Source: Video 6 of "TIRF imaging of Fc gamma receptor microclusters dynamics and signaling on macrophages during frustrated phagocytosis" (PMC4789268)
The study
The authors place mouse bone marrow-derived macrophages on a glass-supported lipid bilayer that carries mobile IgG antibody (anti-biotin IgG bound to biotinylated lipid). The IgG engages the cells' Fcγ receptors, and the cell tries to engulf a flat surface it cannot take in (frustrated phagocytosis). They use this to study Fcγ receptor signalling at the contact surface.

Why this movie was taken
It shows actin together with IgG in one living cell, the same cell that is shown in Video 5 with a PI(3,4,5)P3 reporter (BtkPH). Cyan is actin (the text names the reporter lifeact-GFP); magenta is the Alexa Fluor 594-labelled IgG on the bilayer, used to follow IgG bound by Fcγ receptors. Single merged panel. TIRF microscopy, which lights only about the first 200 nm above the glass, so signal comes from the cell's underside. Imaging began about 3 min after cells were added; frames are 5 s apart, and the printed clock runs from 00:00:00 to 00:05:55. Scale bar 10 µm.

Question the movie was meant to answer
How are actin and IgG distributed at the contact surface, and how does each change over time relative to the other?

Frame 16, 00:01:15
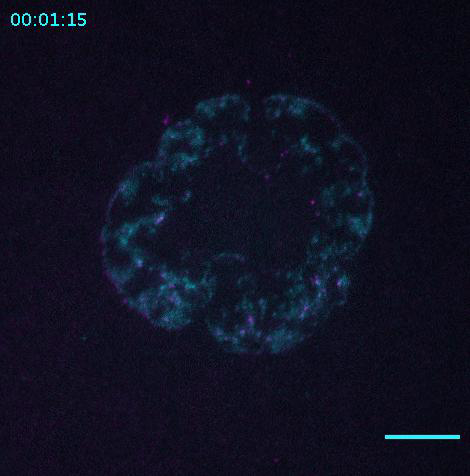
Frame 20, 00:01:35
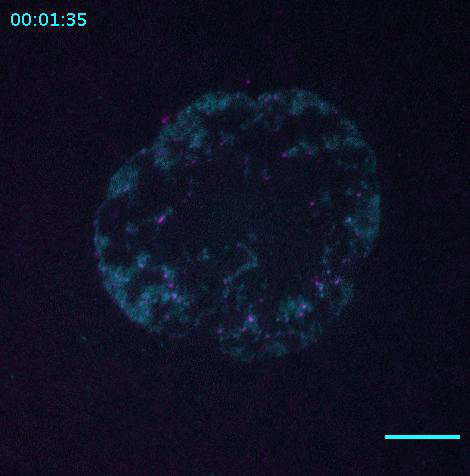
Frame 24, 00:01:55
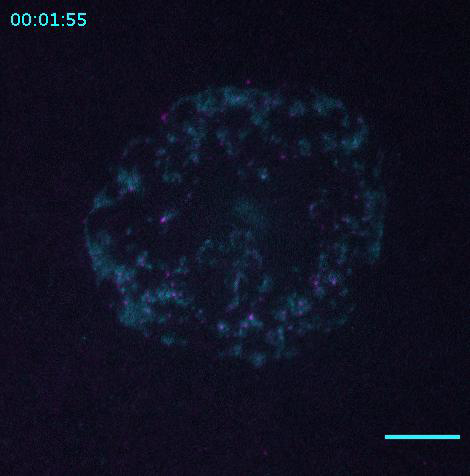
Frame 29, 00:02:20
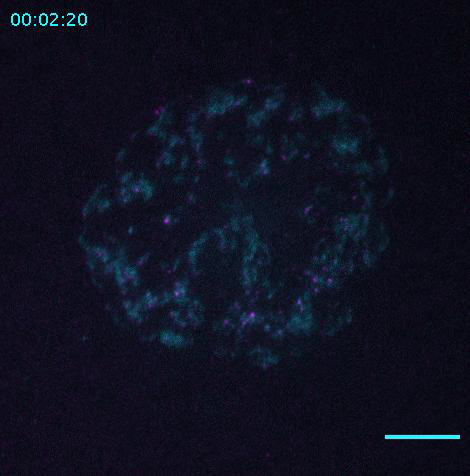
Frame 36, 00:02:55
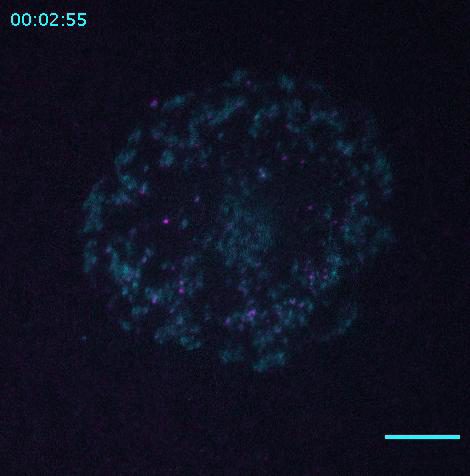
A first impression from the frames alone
Actin arcs, an arch and later an actin-poor pocket recur at one site inside the closed cleft. Three structures that the notes treat separately lie at nearly the same place. A fine arc and small ring appear at the cleft head (about 01:10-01:20), an actin arch opens around an empty interior (02:10-02:20), and an actin-poor zone edged by strands appears (05:10-05:20). None is lined by bright IgG. Lobe closure may have left a scar: a poorly attached or fluid-filled membrane pocket that repeatedly makes and loses contact, or a locally excitable patch of cortex. That would make early spreading geometry a lasting influence on later ventral actin. The co-location is read from contact sheets; continuity of the site between episodes is inferred.

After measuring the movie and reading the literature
Inward-moving actin arc at a macrophage cleft
In the one cell filmed, a thin actin arc at the inner end of a gap between two lobes appears before the gap closes and moves inward as a widening front, similar inward movement occurs round most of the cell, and nothing marks the place as a scar of closure.

What cannot be tested comes first: there is one cell, no membrane or interference signal, and no other movie with an independent actin reporter. Any cause is therefore untested.

The cell spreads on mobile IgG as several lobes. At the inner end of the cleft between the two lower lobes the reader saw an arc with a small ring, then an arch, then a late actin-poor pocket. All exist. Are they recurrences at a scar of lobe closure?

They do not fit that. In frame 4, with the cleft open, a hook and chain of spots already bridges the lobes; they touch only at about frame 17. The line moves from y=289 in frame 5 to 253 in frame 17 and 229 in frame 30, roughly 4-5 um/min. Tracing the path gives a contrast above all 300 frame-shuffled controls. Across the weak stretch, frames 17-27, it still beats the control (p=0.004), but by little, so arc and arch being one front remains an inference.

The cleft is not special either. Inward-moving ridges exceed their control in 15 of 18 sectors, though that control is weak. Fluctuation at the site is ordinary among 177 places of similar radius. Speaking the other way, a dark patch with a bright rim is commoner here than at most places (25 frames, median 4, 92nd percentile), but one other position reaches 32. The arch interior is no dimmer than other dark interior areas (5.9 against 5.6 and 5.4 counts), so nothing positively shows detached membrane. No bright IgG lines the structures, as the reader said.

The pocket is best seen as part of the actin-poor annulus between central patch and outer band, and the arc as a front in the general inward movement of the inner contact margin.

Video 5 shows the same cell; its BtkPH signal matches the nominal actin at about 0.98 with a near-constant ratio. The two reporters overlap spectrally and no unmixing is stated, so 'actin' means actin and/or PIP3 reporter. Videos 2 and 4 lack actin.

The paper pictures the arch in the 140 s panels of Fig. 4a-b but does not describe it in what I read. Expanding actin rings round actin-poor interiors are known in macrophage frustrated phagocytosis, at 2.4 um/min. What is left is one event at a cleft head in one cell: a new case of a known kind, of low interest. Membrane or interference imaging of several closing clefts would settle it.

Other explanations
1) Scar or fluid-filled pocket left by lobe closure (first reader). For: late pocket lies inside the area of the earlier arch; rimmed dark patch at 92nd-95th percentile. Against: arc begins before closure; interior no dimmer than other dark areas; (270,280) scores higher. 0.08.
2) Locally excitable cortical patch firing repeatedly. For: the small ring expands at about 3 um/min. Against: excursions and SD ordinary; arc and arch fit one path. 0.1.
3) Arc and arch are separate fronts. For: break-up in frames 18-21, only a small margin over the null there (5.77 against 5.66). Against: p=0.004 and a full-path score above every shuffle. 0.08.
4) Artefact (drift, IgG bleed, display). Against: kymograph continuity, same structures in Video 5, no IgG match. 0.04.
Variant within the best account: membrane-landing edge rather than wave, perhaps 0.4 of it; the dark centre brightens from 5 to 18-29 counts as it fills. Caveat on all: GFP/mCitrine crosstalk means the signal may be PIP3 reporter as much as actin.

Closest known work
PMC12111861 (review; opened) is nearest: it describes Masters et al., RAW 264.7 cells on IgG glass in TIRF, circular ventral actin waves about 10 um across, expanding at 2.4 um/min, 166 s period, cortical actin depleted inside. Same: expanding actin arc round an actin-poor interior on IgG, similar speed. Differs: mobile IgG bilayer, bone marrow-derived cell, front first seen at a cleft head during early spreading. That location, in one cell, is all that is left as new. The primary paper was not found in this library.
PMC8185649 (passages opened): WAVE complex at saddle-curved membrane and sealing of transendothelial holes; no macrophage lobe clefts in the passages read.
PMC2851664 (abstract only): circular ventral actin waves in Dictyostelium.
PMC4789268: source, opened.

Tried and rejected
Three separate recurrences at one site: arc and arch fit one path. Closure scar: arc predates closure. Unusual variance or recurrence: ordinary. Unique pocket: (270,280) exceeds it. Inward front unique to the cleft: rejected, 15 of 18 sectors exceed the shuffled control. Ring counts at 8-12 px: below expectation near the site (68 against 93; 34 against 47.9); at 16 and 20 px above (31 against 25.5; 35 against 12.7), the last mostly from the late pocket. Independent confirmation from Video 5: rejected, reporters overlap. Debris drift check: failed. Duplicate green channel in Videos 5 and 6: not supported; off-cell noise shared at (-3,0) appears equally in red, while green structure registers at about -1.5 px. IgG structure alone registered best at (0,0), at odds with that noise shift and unexplained, so the duplicate question is not fully closed.

